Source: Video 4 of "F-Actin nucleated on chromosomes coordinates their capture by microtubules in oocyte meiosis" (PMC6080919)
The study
The authors film live oocytes of the starfish Patiria miniata, induced to enter meiosis with 1-methyladenine, and ask how chromosome transport by F-actin and chromosome capture by microtubules are related. Earlier work showed that an F-actin network forms in the roughly 70 µm nuclear region at nuclear envelope breakdown (NEBD) and is needed to bring chromosomes to the animal pole, a site at the cell cortex where two centrosomes nucleate microtubules.

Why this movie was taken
To see chromosomes and the F-actin network together in the nuclear region during meiosis. The oocyte expresses 3mEGFP-UtrCH, which labels F-actin (gray), and H2B-mCherry, which labels chromosomes (cyan). No drug treatment is stated. Microtubules are not labelled. Single panel; each frame is a single confocal section, so objects can enter or leave the plane. 41 frames; no clock or scale bar is printed, and the frame interval and pixel size are not stated.

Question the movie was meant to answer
How do chromosomes move within the F-actin network, and does the network around them change as they move?

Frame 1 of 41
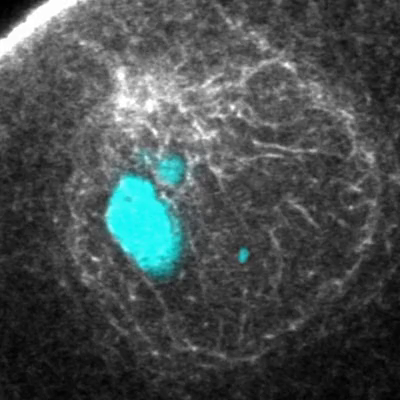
This starfish oocyte is resuming meiosis and faces a scaling problem: small chromosomes are scattered through a nucleus about 70 µm wide, while the two centrosomes that must capture them sit at the animal-pole cortex, farther than their microtubules can readily reach. Earlier work showed that an F-actin network assembles in the nuclear region at NEBD and brings distant chromosomes to within capture range. Here UtrCH reports the filaments and H2B the chromosomes, so the movie can test whether chromosomes travel with the network and whether the mesh around them changes as they move. Microtubules are unseen, so capture can only be inferred.

NEBD has probably already begun, since filaments and bundles span the nuclear interior, although an F-actin-rich rim still outlines the former nucleus. The network is uneven: it is densest on the side toward the strongly labelled cortex, presumably near the animal pole, and sparser with long, separate strands deeper in. One compact H2B body a few micrometres across lies in that sparse region and is probably a chromosome still to be transported. The huge H2B-positive mass is far too large for a chromosome and is most likely the nucleolus, which retains H2B. The rounder, dimmer body beside it could be nucleolar material or an out-of-focus chromosome. A single frame cannot show movement or contraction.

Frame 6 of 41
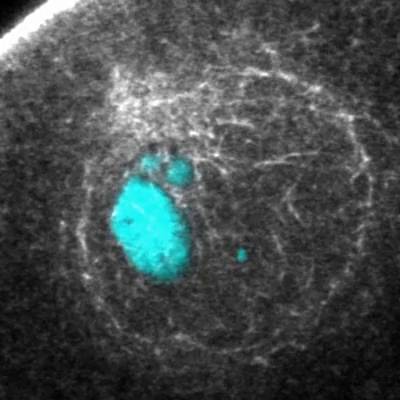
The F-actin network is remodelling in place, and the lone chromosome has not yet been delivered anywhere. The UtrCH-labelled rim sits about 1 µm further in on both its nucleolar and far sides, and the nucleolus and its round neighbour shift by roughly 1.5 µm toward the interior, while the chromosome stays within about half a micrometre of its start. A network just starting to contract could give this pattern, but so could a small drift of the focal plane across the curved rim, and shifts this small do not establish contraction.

The filaments themselves change clearly: the rounded actin-lined pocket at the rim flattens into a smoother arc, several long strands in the deep region fade or leave the plane, and the dense patch on the cortical side becomes more diffuse. No dense actin shell forms around the chromosome, which remains in sparse mesh. The nucleolus's H2B signal looks slightly more mottled, possibly early disassembly.

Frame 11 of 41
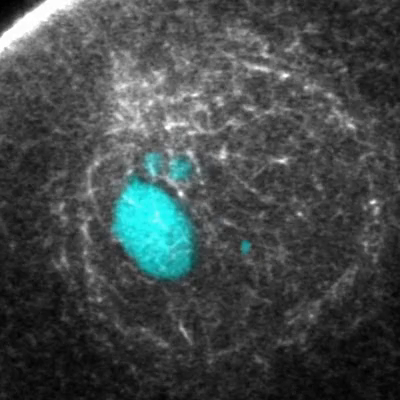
The lone chromosome creeps toward the cortical, presumably animal-pole, side, but only slightly. Scaled to a nuclear region of about 70 µm, it covers roughly 2 µm, while the nucleolus stays at almost the same depth. It dims, drops out of the section and returns along the same course, so it probably also moves in depth. The surrounding actin remains sparse and forms no lasting shell. Passive carriage by the wider mesh could explain so small a move, but one section cannot rule out a local pull or simple wandering.

The network is still turning over: long deep strands are replaced by others, the rim becomes patchier and separates into parallel strands near the nucleolus, and the cortical-side patch flares before becoming diffuse. Filaments persist between the nucleolus and its two round neighbours.

The far rim does not draw inward. It, the nucleolus and the chromosome share a small sideways shift of about 1 µm, so nothing here shows the network contracting as a whole.

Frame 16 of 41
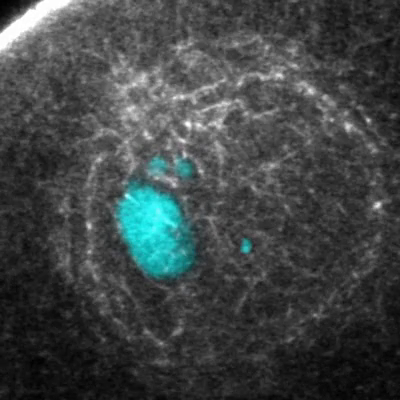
The F-actin network keeps reorganising, but the lone chromosome stands still, ending within about half a micrometre of where it began. Its H2B signal fades and then recovers, which suggests small movements in depth. The mesh around it stays sparse, with no actin shell, so a filled network alone is not moving it.

On the cortical side, part of the diffuse UtrCH patch gives way to longer, roughly parallel bundles, some of which persist over several frames. Deep strands also last a few frames before weakening. Filaments are probably being bundled or aligned by crosslinkers or tension, though strands tilting into the plane could look similar.

The nucleolus dims and its profile shrinks by about 5% in length and width, consistent with early disassembly or a changed section through it. Its outer edge and the two round bodies shift about 1 µm inward, while much of the far rim moves about 1–2 µm outward, the opposite of what whole-network contraction would give.

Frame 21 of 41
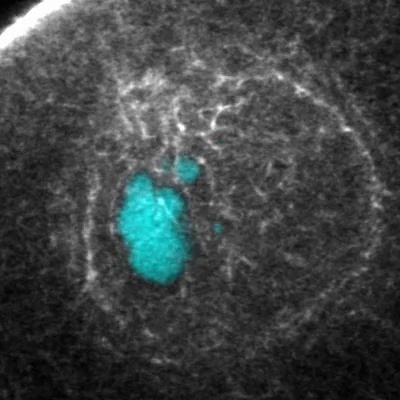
The lone chromosome starts directed transport: after holding nearly still for most of this interval, it sets off abruptly toward the presumed animal pole and covers roughly 8 µm over the last two frame steps, the second longer than the first. The nucleolus barely shifts meanwhile, so drift of the oocyte cannot explain the run. The chromosome also shrinks and dims in section, probably because it is leaving the focal plane, so the true path may be longer.

Fine actin strands just behind it shift roughly the same way and no dense shell surrounds it, consistent with the local mesh carrying it as it contracts or flows. A pull from unlabelled microtubules could also produce this sudden start. The far rim holds its place, so any contraction is not yet visible across the whole network.

Cortical-side bundles join into a branched mesh with bright nodes, perhaps where crosslinkers or motors gather filaments. The nucleolus becomes notched and lobed, supporting early disassembly, while one round neighbour fades, by dissolving or leaving the section.

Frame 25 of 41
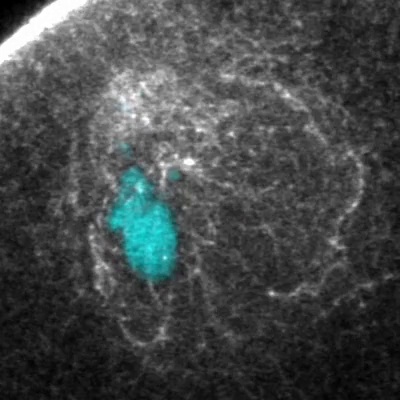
The actin-rich nuclear boundary is now drawing inward while the lone chromosome continues poleward, the strongest evidence so far for transport by a contracting network. The far rim breaks into buckled segments, and its deep side retreats roughly 5–7 µm. The chromosome leaves the section once, returns faintly on the same line in the next two frames, and brightens by the last, averaging about 4 µm per frame step for some 16 µm. This steady travel suits carriage by the mesh better than an abrupt microtubule pull, but does not exclude one. The oocyte surface shifts about 2 µm the opposite way, so drift cannot explain it.

Actin is also building up at the chromosome itself: a bright UtrCH node appears on its poleward side and becomes a bracket that cups it without enclosing it. In starfish oocytes Arp2/3 is reported to assemble actin patches on migrating chromosomes (PMC10014578), so this may be local nucleation, though piled-up mesh could look similar. Strands trail from here into the deep region. Cortical-side filaments become a denser patch containing faint H2B spots, possibly other chromosomes.

The nucleolus narrows and tapers toward this patch, probably from disassembly and deformation. Its faded neighbour brightened again before disappearing, so the earlier fading was probably a section effect, not dissolution.

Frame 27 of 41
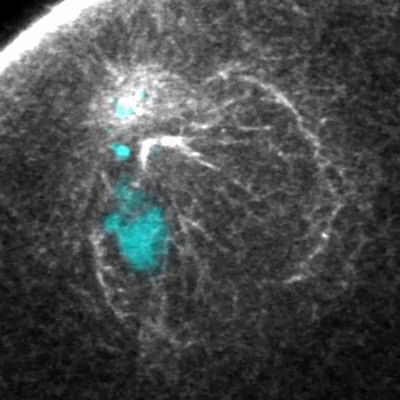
The contracting F-actin network is probably still carrying the lone chromosome poleward, and the actin next to it is now thickening sharply. The chromosome advances a little under 4 µm per frame step, much as before, but fades almost out of the section. The UtrCH bracket on its poleward side grows into a thick arch, and the two advance together. Strands splay from the arch toward the far rim, whose deep side draws in a further 3–4 µm, as expected if filaments are gathered and pulled under tension.

The arch is several times wider than the chromosome, but that does not make it mere compacted mesh. Starfish chromosomes are reported to carry Arp2/3-assembled actin patches that keep microtubules off their kinetochores during transport (PMC10014578), and in a companion movie of this study dense clouds, much reduced by latrunculin B, surround most scattered chromosomes. Filaments nucleated at the chromosome are therefore a leading explanation, with mesh perhaps piling onto them. Neither is reported directly here.

Nearer the cortex, the faint H2B spots become bright and compact, supporting their identity as chromosomes. Several lie within an increasingly dense actin patch; another, just outside it, barely moves. Radial strands from the patch might follow microtubule asters, but microtubules are unseen. The nucleolus loses H2B most clearly at its poleward end, probably by continued disassembly.

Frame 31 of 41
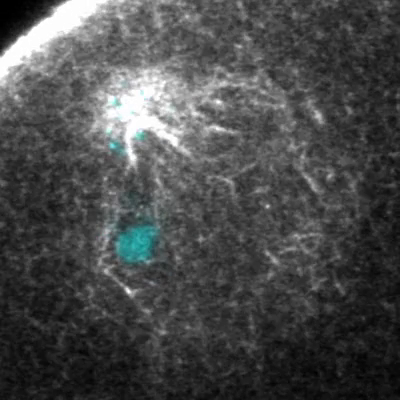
The lone chromosome is arriving at the collection site near the animal pole, and its transport is slowing. It covers only about 5 µm in this interval, with steps falling from just over 2 µm to under 1 µm. The UtrCH-rich arch stays coupled to it, keeping it in the concave side, until the arch's poleward face merges with the growing actin patch that holds the other chromosomes. This probably reflects contraction nearing its end. Microtubule capture could also change its motion, but nothing here shows it.

Away from the patch, the far rim draws in about 5 µm more, then breaks into faint fragments, and few long strands remain. The finer UtrCH signal in the region behind the chromosome does not fall and if anything rises slightly, so the space is not simply emptied: filaments are probably being gathered or replaced there as the long bundles break up. Earlier work found that new filaments polymerise at the old nuclear boundary and fill the space left by the contracting network (PMC5788506), which could contribute.

The nucleolus loses its poleward lobes and shrinks to a small round remnant without moving poleward, so it is probably dissolving in place rather than being delivered.

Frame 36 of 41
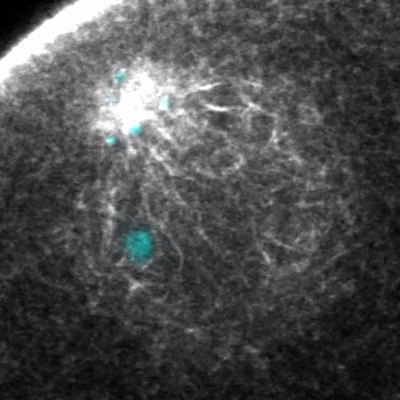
The lone chromosome has reached the collection site and stopped, and the arch that accompanied it is coming apart while the main actin patch stays dense. The chromosome advances less than 2 µm, mostly in the first two frame steps, then holds at the patch's deep edge. The arch's thick legs last a few frames, then shorten and split into thin strands, and its crest is absorbed into the patch, whose saturated core is larger than at the start of the interval. Loss of the legs once motion ends fits an actin-driven phase finishing. If actin on chromosomes shields them from microtubules, as reported (PMC10014578), a dense patch means capture may still be held back here, but microtubules are unseen.

The other H2B spots lie mainly around the patch's edge, and one on its inward side becomes clear, probably entering the section. Any within the saturated actin signal could be masked.

Fine strands reappear from the patch toward the nucleolus, and curved filaments border open pockets, so the network is still remodelling behind the gathered chromosomes. The nucleolus narrows by about a quarter without moving poleward, supporting dissolution in place.

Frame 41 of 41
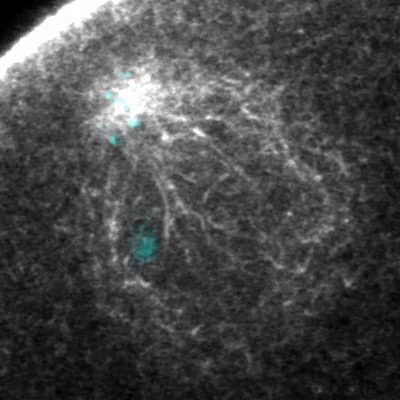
The actin-driven delivery phase looks finished: the chromosomes stay clustered at the collection site while the dense F-actin around them begins to thin. Of the two H2B spots at the patch's deep edge, one holds still and the other creeps poleward by about 1.5 µm, half of it in the last step. The saturated UtrCH core changes little at first, then shrinks over the last two frames to about half its area, and H2B spots appear inside it in the final one. Loss of actin may have unmasked them, but the inward-side chromosome disappears in the same step, so a change of focal plane probably contributes. Because the actin patches are reported to keep microtubules off kinetochores until they go (PMC10014578), thinning here would open the way to capture. Chromosomes that stay put as the actin thins could be held by microtubules, which remains a guess in this movie.

Remaining filaments still turn over: curved strands around pockets give way to longer ones splaying from the patch past the nucleolus, without carrying it poleward. Faint actin arcs still outline the inner nuclear region, so disassembly is incomplete. The nucleolus dims and becomes patchy in place, as expected if it is dissolving.

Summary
The starfish oocyte gathers scattered chromosomes at the animal pole, where centrosomal microtubules can capture them. Earlier work showed that this long-range step needs F-actin. Times are frame numbers because no interval is given. In frames 1–19, an uneven UtrCH-labelled network fills the nuclear region and its filaments turn over, but the rim shows no sustained retreat and the lone deep chromosome makes almost no net progress. It starts abruptly in frame 20, and from about frames 22–23 the far rim draws inward, by roughly 10–16 µm along much of its length by frame 31. From frames 24–25, actin builds up on the chromosome's poleward side and thickens into an arch that advances with it. By frame 31 the arch has merged with a dense patch holding other chromosomes; by frame 36 transport has stopped after roughly 37 µm of net travel, scaled to a 70 µm nuclear region. The patch stays dense until about frame 39 and has lost half its saturated area by frame 41, partly perhaps through a focus change. The nucleolus loses most of its H2B-labelled profile without moving poleward, probably dissolving in place.

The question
The movie largely answers it for one chromosome. It waits, then moves directionally and fairly steadily (frames 20–27) before slowing (27–31). Inward rim movement that starts at nearly the same time supports carriage by contracting F-actin. The network does change locally: actin is sparse around the chromosome until about frame 22, a bracket cups it by frame 25, an arch accompanies it in frames 26–33, and the arch comes apart after arrival (34–36) before the shared patch thins (40–41). The movie alone cannot decide whether the arch is compacted network or actin assembled at the chromosome; reports of Arp2/3-assembled patches on starfish chromosomes (PMC10014578) and the dense clouds around chromosomes in a companion movie favour local assembly. Microtubules are unseen, so capture cannot be timed. The chromosome leaves the section in one frame but returns faintly on the same line at the expected spacing, so its track is well supported though still two-dimensional.

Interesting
1. The arch forms mainly on the chromosome's poleward side (frames 25–31). Patches on chromosomes are reported to block premature microtubule attachment (PMC10014578), so a shield facing the centrosomes would be well placed; but mesh may also pile up on that side, and one section may hide the rest of a shell. I am confident of the association but not its cause. Three-dimensional imaging of the arch with labelled microtubules, Arp2/3 inhibition, and comparison with injected inert beads would separate these.

2. The nucleolus is not carried poleward, although the chromosome travels past it (frames 20–31). It may be poorly coupled to the mesh, tethered, or outside the strongest flow. I am fairly sure of the difference, though dissolution complicates tracking. Three-dimensional imaging with beads of several sizes placed near the nucleolus would test this.

3. Network presence does not start transport: filaments fill the region through frame 19, yet directed movement begins in frame 20 and the rim follows within a few frames. Filament disassembly has been proposed to drive this contraction (PMC5788506), so the wait may end when disassembly or connectivity crosses a threshold, or this deep chromosome may wait for a contraction front. Confidence is moderate, from one chromosome. Tracking many chromosomes and beads in 3D, with actin stabilised or crosslinkers altered, would test it.

